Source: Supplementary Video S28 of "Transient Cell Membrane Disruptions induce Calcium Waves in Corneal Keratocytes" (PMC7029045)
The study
The authors use a multiphoton laser to make a small tear in the plasma membrane of one keratocyte (corneal stromal cell), in culture or in tissue, and image calcium in that cell and its neighbours under different media and drugs.

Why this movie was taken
It belongs to a comparison of ex vivo human corneal rims in DMEM with and without the gap junction blocker 18α-GA (30 µM, 1 h). From the file order this is most likely the 18α-GA rim; its own legend was not available, so the treatment is not fully certain. Green is the calcium dye Cal-520-AM, brighter when calcium rises. Single panel, one thin confocal section (about 1.8 µm), 20x objective, no scale bar. The methods give 50 scans at 1 per second; in tissue the 820 nm laser pulse (9 µm region) is repeated after every 3 scans. The red arrow points to the targeted cell; the white circle is an author annotation used for a distance measurement.

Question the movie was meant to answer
With gap junctions blocked, does calcium signal change in the targeted cell or in other cells, and if so when and how far away?

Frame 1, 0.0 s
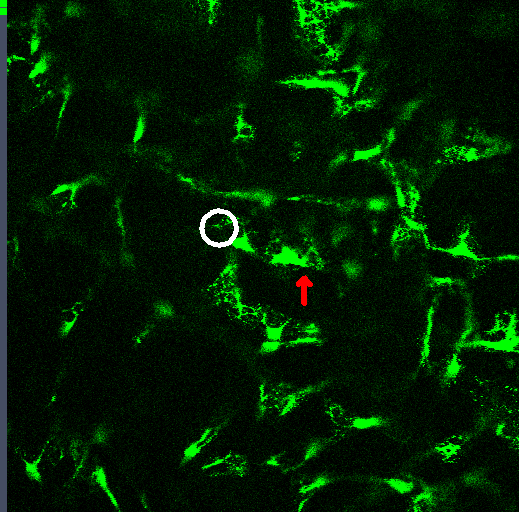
Keratocytes, the resident cells of the corneal stroma, form a sparse network in this human rim, lying between collagen lamellae that carry no dye. Compact cell bodies extend branched, lace-like processes toward neighbours; the fainter, blurred profiles are probably cells partly outside the thin section. In cornea, such processes can meet at connexin gap junctions, which pass ions and small messengers such as IP3. Resting cells hold cytosolic calcium at roughly 100 nM against millimolar levels outside, so a membrane tear should let calcium flood in. Neighbours could then respond through junctions, or to ATP released from the damaged cell and acting on their purinergic receptors. If this rim did receive 18α-GA, the junctional route should be reduced and the diffusible route left largely available.

The network appears to be at its pre-wound baseline, since pulses are due only after each third scan. The targeted cell already has a strongly Cal-520-bright body with dimmer, net-like processes, but so do several distant cells, so this is not evidence of injury. Brightness also reflects dye loading and depth, and the saturated bodies could hide a further rise; processes and dim cells should reveal calcium changes better.

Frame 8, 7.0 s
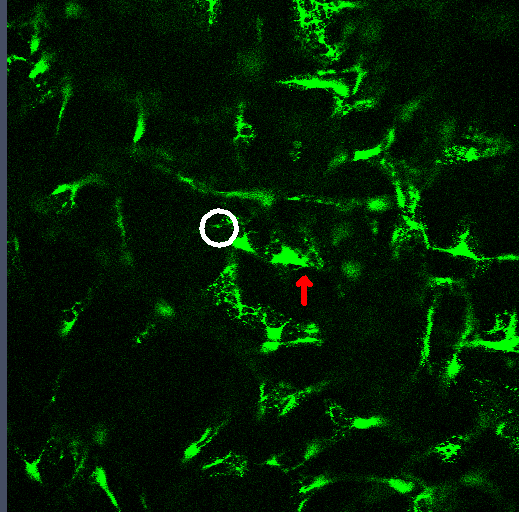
The keratocyte network is still at rest: over these seven seconds neither the targeted cell nor any neighbour shows a Cal-520 rise beyond scan-to-scan flicker. The targeted cell's dim, lace-like processes, where a calcium rise should show even though its body is saturated, keep their brightness and shape, as do the small adjacent cell and the cell below with net-like processes.

By the stated schedule, about two laser pulses should have been delivered by now, although the frames do not show them. The simplest reading is that the membrane is still intact. In other cells, calcium entering through a sizeable tear usually spreads through the cytosol within a second or so. Pulses are repeated in tissue probably because scatter and depth make a single pulse unreliable. A tiny tear that resealed quickly, or a rise confined to the saturated body, remains possible. Without evidence of a wound, the quiet neighbours say nothing yet about gap junction block.

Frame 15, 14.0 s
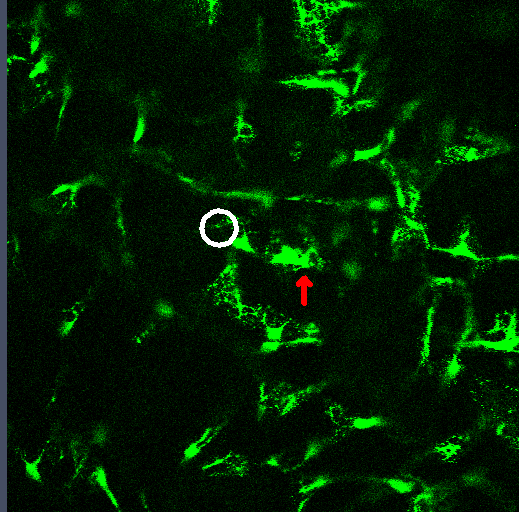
The targeted cell now shows its first probable response to the laser. A slight gain along its body edge at 10 s is barely beyond flicker. The definite step comes between 12 and 13 s, when the strands at the arrowed end brighten by about a fifth; by 14 s they are about a third brighter and joined to the saturated Cal-520 body. The timing fits the fourth scheduled pulse, and the signal persists rather than flickering. Calcium entering through a small membrane tear is the likeliest cause.

The rise stays local: processes on the far side of the body barely brighten. Buffering, pumps or partial resealing might be limiting its spread, although the saturated body could hide calcium passing through it. Local laser-induced fluorescence, or swelling that brings more cytoplasm into the thin section, could also contribute.

The small adjacent cell, the net-like cell below and more distant keratocytes show no clear rise. This would fit blocked junctions, but a weak local wound might not send a detectable signal, so it does not yet test the block.

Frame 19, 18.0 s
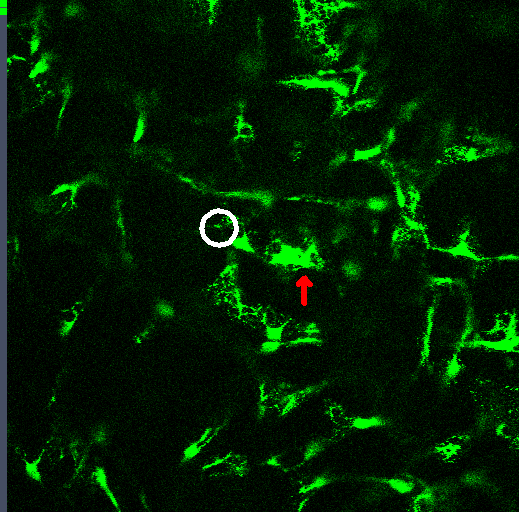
The targeted cell's response is still building, so calcium is probably entering faster than pumps and resealing can clear it. Its Cal-520 signal widens in a modest step around 15 to 16 s and then holds. The dark gaps between strands at the arrowed end fill in, the upper strand fuses with the bright patch, and the body's upper edge and far end become slightly fuller. The step falls near the expected fifth pulse, so a fresh or enlarged tear is plausible, though slow spread from the earlier one would look similar. The fuller far end suggests that the rise is no longer confined to the arrowed side, but swelling or a small focus shift could add to this in so thin a section.

The small adjacent cell, the net-like cell below and the thin process above stay at their earlier brightness. Several seconds after the first probable entry, no detectable signal has reached them by junctions or by diffusible ATP. That fits blocked junctions without proving it, since the wound may still be too small to release much ATP.

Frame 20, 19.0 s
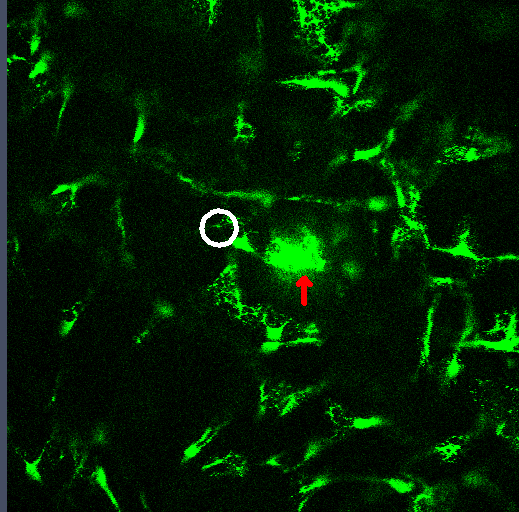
The targeted cell now floods with calcium. Within one scan its Cal-520 signal jumps from the arrowed end to the whole cell, including the far-side processes, and the lace-like gaps between strands fill in. The speed and the match to the expected sixth pulse point to a substantial membrane tear, with calcium pouring down its steep gradient, possibly amplified by release from internal stores. The earlier steps now look more like minor leaks or local laser effects than the main wound.

A diffuse halo also surrounds the cell. It is probably out-of-focus light from cytoplasm above and below the section, although dye escaping through the tear into calcium-rich fluid could add to it.

The thin strand toward the small adjacent cell and the fine processes in the circled area look slightly clearer, but this is close to flicker or a small focus shift. No neighbour shows a definite rise; only now, with a strong source, do the coming seconds begin to test the block.

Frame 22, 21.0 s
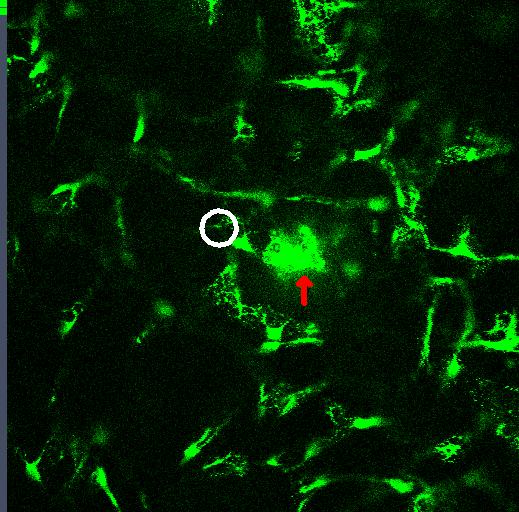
The wounded keratocyte's calcium stays high after the flood, so influx and any store release still match or exceed removal and resealing. Cal-520 holds through 20 and 21 s, while the far side fills slightly outward and the upper strand ends in a rounded knob. The knob, and a round dye-poor spot on the far side, lie where the resting cell already had a faint process and a gap in its net. They are therefore probably existing structures made visible by the brighter dye. Swelling, as water and ions enter and calcium weakens the cortex, could still round the knob, but neither a new bleb nor a repair vacuole is demonstrated.

The halo is beginning to widen. It is nearly level beside the cell but still climbing about one cell length away. Glare should rise and fall with the cell at all distances together, so dye escaping through the tear into calcium-rich fluid is becoming the likelier source. ATP could leave by the same opening.

The small adjacent cell, the net-like cell below and the thin process above show no rise beyond flicker and halo. About two seconds after the flood, this fits blocked junctions, but a slower ATP response could still follow.

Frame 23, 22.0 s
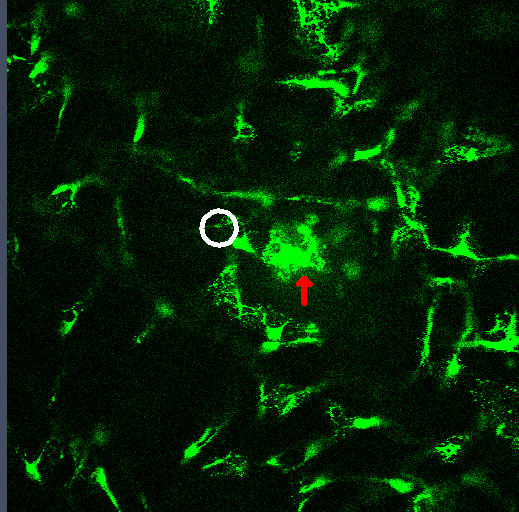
The wounded keratocyte begins to lose signal three seconds after its calcium flood, in a single step that fits the seventh pulse. Cal-520 dims first in the thin periphery: gaps reopen between the strands on both sides and the lower edge frays, while the central body stays saturated. The halo does not dim with the cell. It holds beside it, grows by about half one cell length away and roughly doubles beyond that. A cell that dims while its halo spreads is probably spilling dye through a tear that is still open, so this loss is not evidence of repair. Bleaching by the pulse and calcium removal by pumps could contribute.

A second, fainter rounded lobe lights up beyond the knob on the upper strand. A dim profile was already present there at rest, so calcium and dye filling an existing process is likelier than a new bleb, though swelling could enlarge it.

The small adjacent cell, the net-like cell below, the thin process above and the blurred profiles beyond the arrowed end still show no clear rise above the halo. Any spread by junctions or ATP remains undetected.

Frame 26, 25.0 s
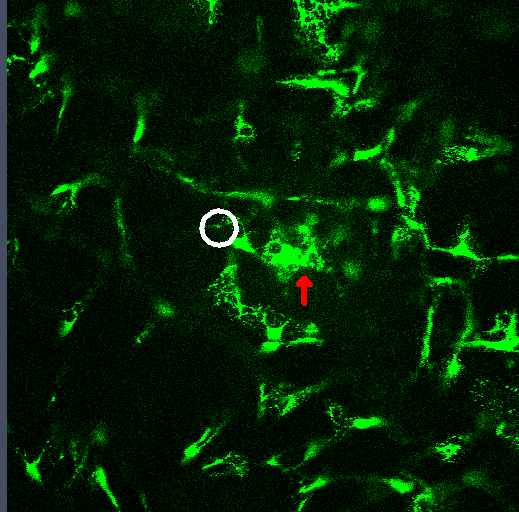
The wounded keratocyte keeps losing Cal-520 signal, and the loss now reaches the edges of its body as well as the thin periphery. The upper strand thins until its knob stands almost apart, and the arrowed end breaks back into separate strands, while the central body stays saturated. The decline is uneven: most of it falls between 24 and 25 s, as at 22 s, with a slower loss between. Both steps fit scheduled pulses. Each pulse may bleach dye or reopen the tear, though unrecorded time during the pulse would also compress change into that interval. Smooth pumping alone explains the pattern less well.

The halo now fades beside the cell but is still brightening faintly farther out. That outward lag is what a small molecule diffusing from the wound should show, so dye loss gains support, and ATP could travel the same way.

The round dye-poor spot on the far side is distinct again in its pre-wound place, as expected for a gap in the net. The small adjacent cell shows at most a faint gain, too close to the halo to call, and the net-like cell below and the process above remain unchanged six seconds after the flood.

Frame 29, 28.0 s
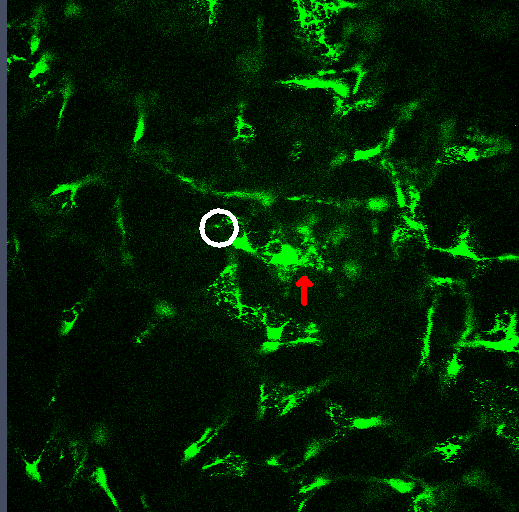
The first probable neighbour responses appear while the wounded keratocyte is still fading. From 25 to 28 s the rim of the small adjacent cell, and its strand facing the wound, brighten while the nearby halo weakens, so glare cannot explain the gain. A blurred profile beyond the target's arrowed end, on the opposite side, also begins to brighten; it is probably part of another cell just outside the section. The second blurred profile nearby does not change, which argues against a focus shift. These gains are small but begin only some six to nine seconds after the flood, several seconds after the halo reached both places. ATP released with the dye would fit, as would slow leakage through incompletely blocked junctions.

The wounded cell's saturated Cal-520 region shrinks to a compact core, again mostly in a step near the ninth pulse. The arrow-side edge of the body is now slightly dimmer than before wounding, so dye loss or bleaching adds to any calcium clearance. At the arrowed end some beads emerge where the resting cell was almost dark; they are probably fine processes carrying a calcium rise, or swollen after injury.

The net-like cell below and the process above remain unchanged.

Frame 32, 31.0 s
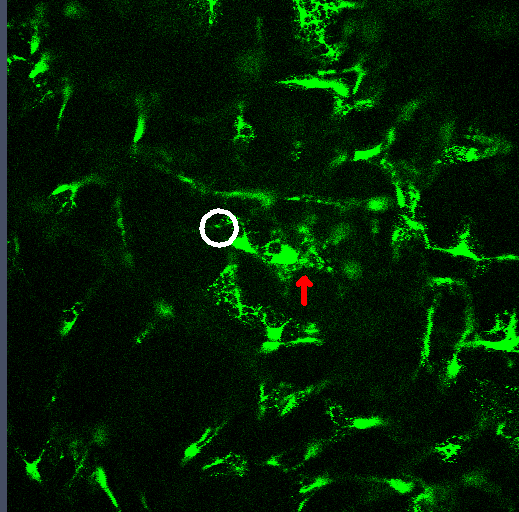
The neighbour responses are now clear while the wounded keratocyte keeps fading. Between 28 and 31 s the small adjacent cell's saturated body enlarges and its strand toward the wound brightens further. The blurred profile beyond the target's arrowed end is now about a quarter brighter than at rest. The halo is still weakening around both, and the second blurred profile is flat, so calcium is probably rising in two separate cells on opposite sides of the wound. A signal reaching both sides fits ATP spreading through the extracellular space, but residual junctions could also serve both.

The wounded cell loses Cal-520 more slowly, from its upper strand, knob and arrowed-end processes. The arrow-side part of its body is now about a quarter below its pre-wound brightness, although the rest of the core is still saturated. Since calcium clearance should at most return the cell to rest, dye loss or bleaching at the laser site is likely, and resealing cannot be judged. A tenth pulse was due near 30 s, without a new rise.

The far-side dye-poor spot keeps its place as the signal falls, as expected for a gap between strands. The net-like cell below and the process above show no rise beyond flicker.

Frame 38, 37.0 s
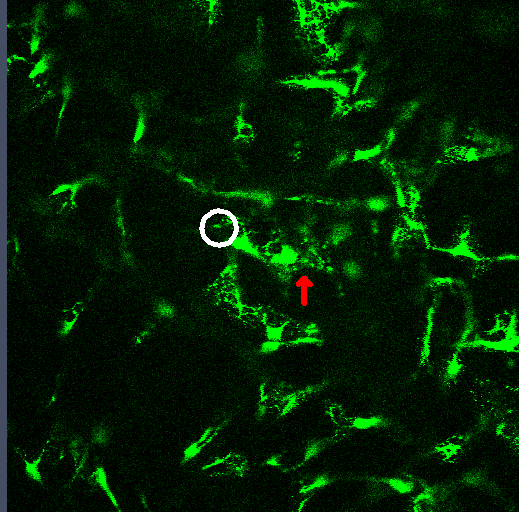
The small neighbour's calcium rise strengthens as the wounded keratocyte fades. Between 31 and 37 s its saturated Cal-520 body grows to over a third larger than at rest, its strand reaches the wounded cell's edge, and its short upper processes begin to brighten. Much of this gain falls near 34 and 37 s, where pulses are due. Repeated wounding may be sending fresh signal each time, though unrecorded time during pulses could look the same. The blurred profile on the other side also climbs, to about half above rest.

Both rises have built for about ten seconds, which is slow for open junctions. In cultured astrocytes the near wave runs through gap junctions at about 23 µm/s and the ATP-driven far wave at about 9 µm/s (PMC5640625). A slow build therefore fits ATP with store release, as reported beside wounded kidney cells (PMC5769656), but residual junctions remain possible.

The wounded cell keeps dimming: the arrow-side part of its body falls to about half its pre-wound brightness and its upper knob fades. The ring around the dye-poor spot opens into branching strands, in keeping with a gap in the network. The net-like cell below and the process above remain essentially unchanged.

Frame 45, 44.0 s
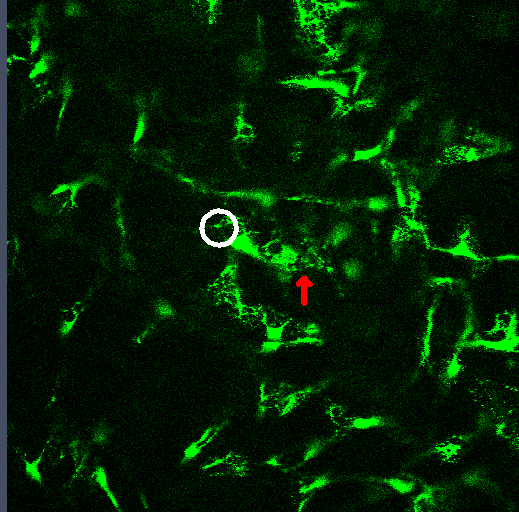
Calcium in the small neighbour is probably still rising while the wounded keratocyte's core fails. The neighbour's saturated body is now about two-thirds larger than at rest, its upper processes are well filled, and its fine processes in the circled area have brightened by roughly a quarter to a third. The response thus moves from the side facing the wound toward the far side over nearly 20 s. The blurred profile beyond the target's arrowed end is about 70% above rest, so at least two cells respond. A gain of this length favours sustained entry or repeated store release over flicker, and the steady second blurred profile argues against drift in focus.

By 43 to 44 s the wounded cell's solid core has become mottled. Its arrow-side part has lost more than half of its pre-wound brightness, and the rest has now fallen below saturation too. Dye or cytoplasm lost through the tear, or bleaching by repeated pulses, must be adding to calcium clearance, so the fading cannot be read as repair. Further pulses were due near 39 and 42 s; each is followed by a small further drop, not a new rise.

The net-like cell below stays unchanged, and the process above shows no definite gain. ATP and residual junctions still cannot be told apart.

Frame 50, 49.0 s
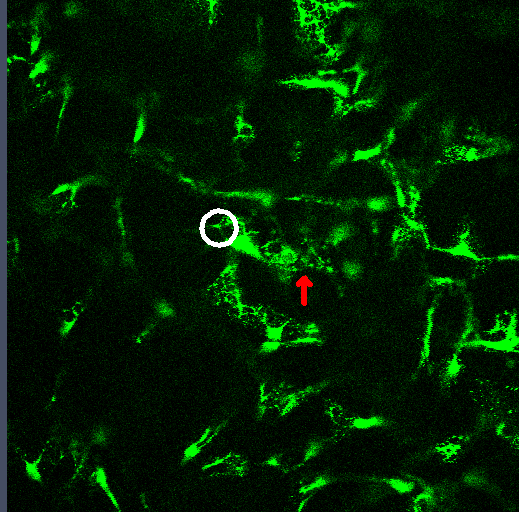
The small neighbour's probable calcium rise now extends along its processes, while the wounded keratocyte continues to lose signal. By 49 s the neighbour's saturated Cal-520 body is about 80% larger than at rest, and a fine branch inside the circle, on the side away from the wound, is more continuous, with the circled processes up by about half. The blurred profile beyond the target's arrowed end has also gained about 80%. Rises sustained for over 20 s suggest continued entry or store release.

The wounded cell's core breaks into a dim, mottled net, well below its pre-wound brightness, so dye loss or bleaching is established alongside any calcium clearance and resealing is not demonstrated. Some beads beyond its arrowed end remain brighter than at rest, so the loss is greatest in the cell body. Pulses due near 45 and 48 s bring no new flood.

The net-like cell below and more distant keratocytes remain unchanged. The wound therefore produced one fast rise in the target and slow rises in two nearby cells. In a DMEM rim without the blocker from the same study, a cell twice as far away brightened in the same scans as the target, yet nearer cells also joined late. The short reach here fits reduced coupling; the delay alone does not show it.

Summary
Keratocytes keep cytosolic calcium very low, so a membrane tear lets it flood in, and neighbours can be signalled through gap junctions or by released ATP. The network was quiet until about 9 s. The targeted cell's Cal-520 signal rose locally at the arrowed end (definite step at 13 s), widened at 16 s and filled the whole cell within one scan at 19 s, probably as a larger tear opened. From 22 s the cell dimmed, mostly in steps at the scheduled pulses, while a faint halo kept spreading outward and reached greater distances later. That pattern suggests dye escaping through the tear. By 28–31 s the arrow side of the body was below its pre-wound brightness, so dye loss or bleaching adds to calcium clearance, and resealing is not demonstrated. The knob-like lobes and dye-poor spot lie on structures already faintly visible at rest. From 25–28 s the small adjacent cell and a blurred profile on the opposite side began to brighten, and both kept rising to the end. Other cells showed no definite response.

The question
Partly. Calcium very probably rises in the targeted cell (13–18 s, flood at 19 s). It probably also rises in one adjacent cell and in one blurred, partly out-of-plane profile, both from 25–28 s, some six to nine seconds after the flood. The adjacent cell's response spreads from its wound-facing strand to its far processes inside the circle by about 40–49 s. In the study's legended rim movies the circle marks the farthest affected cell. Without a scale bar I can give only a relative distance: the circle lies about a fifth of the field width from the arrow tip. In a DMEM rim without the blocker (Video S13) it lies about two-fifths away, and that cell brightened in the same scans as its target. The shorter, slower spread here fits reduced coupling with ATP signalling. However, nearer cells in the DMEM rim also responded late, magnification may differ, and this movie's treatment is not confirmed. One rim of each kind cannot settle the blocker's effect.

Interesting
1. The spreading halo may act as a clock for extracellular diffusion. It is already near its peak at the adjacent cell by about 22 s, yet that cell starts to rise at 25–28 s and builds for over 20 s. ATP could have arrived earlier than the response, so a threshold, ATP breakdown or slow store release may set the pace. Confidence is moderate for the delay, low for the cause. Test with apyrase, P2 receptor blockers and store depletion, with 18α-GA confirmed by dye transfer.

2. Both the target's fading and the neighbour's gain advance mainly in steps where pulses fall. Each pulse may reopen the target and release more dye and ATP, or scanning may simply pause during the pulse. Confidence is high for the steps, low for the mechanism. Test with time-stamped frames and by stopping the pulses after the flood.

3. The target responded locally before flooding, which could mean repeated small tears or progressive weakening until repair failed. Confidence is moderate for the steps, low for the mechanism. Test by varying pulse number, adding propidium iodide to report open membrane, and repeating in calcium-free medium.

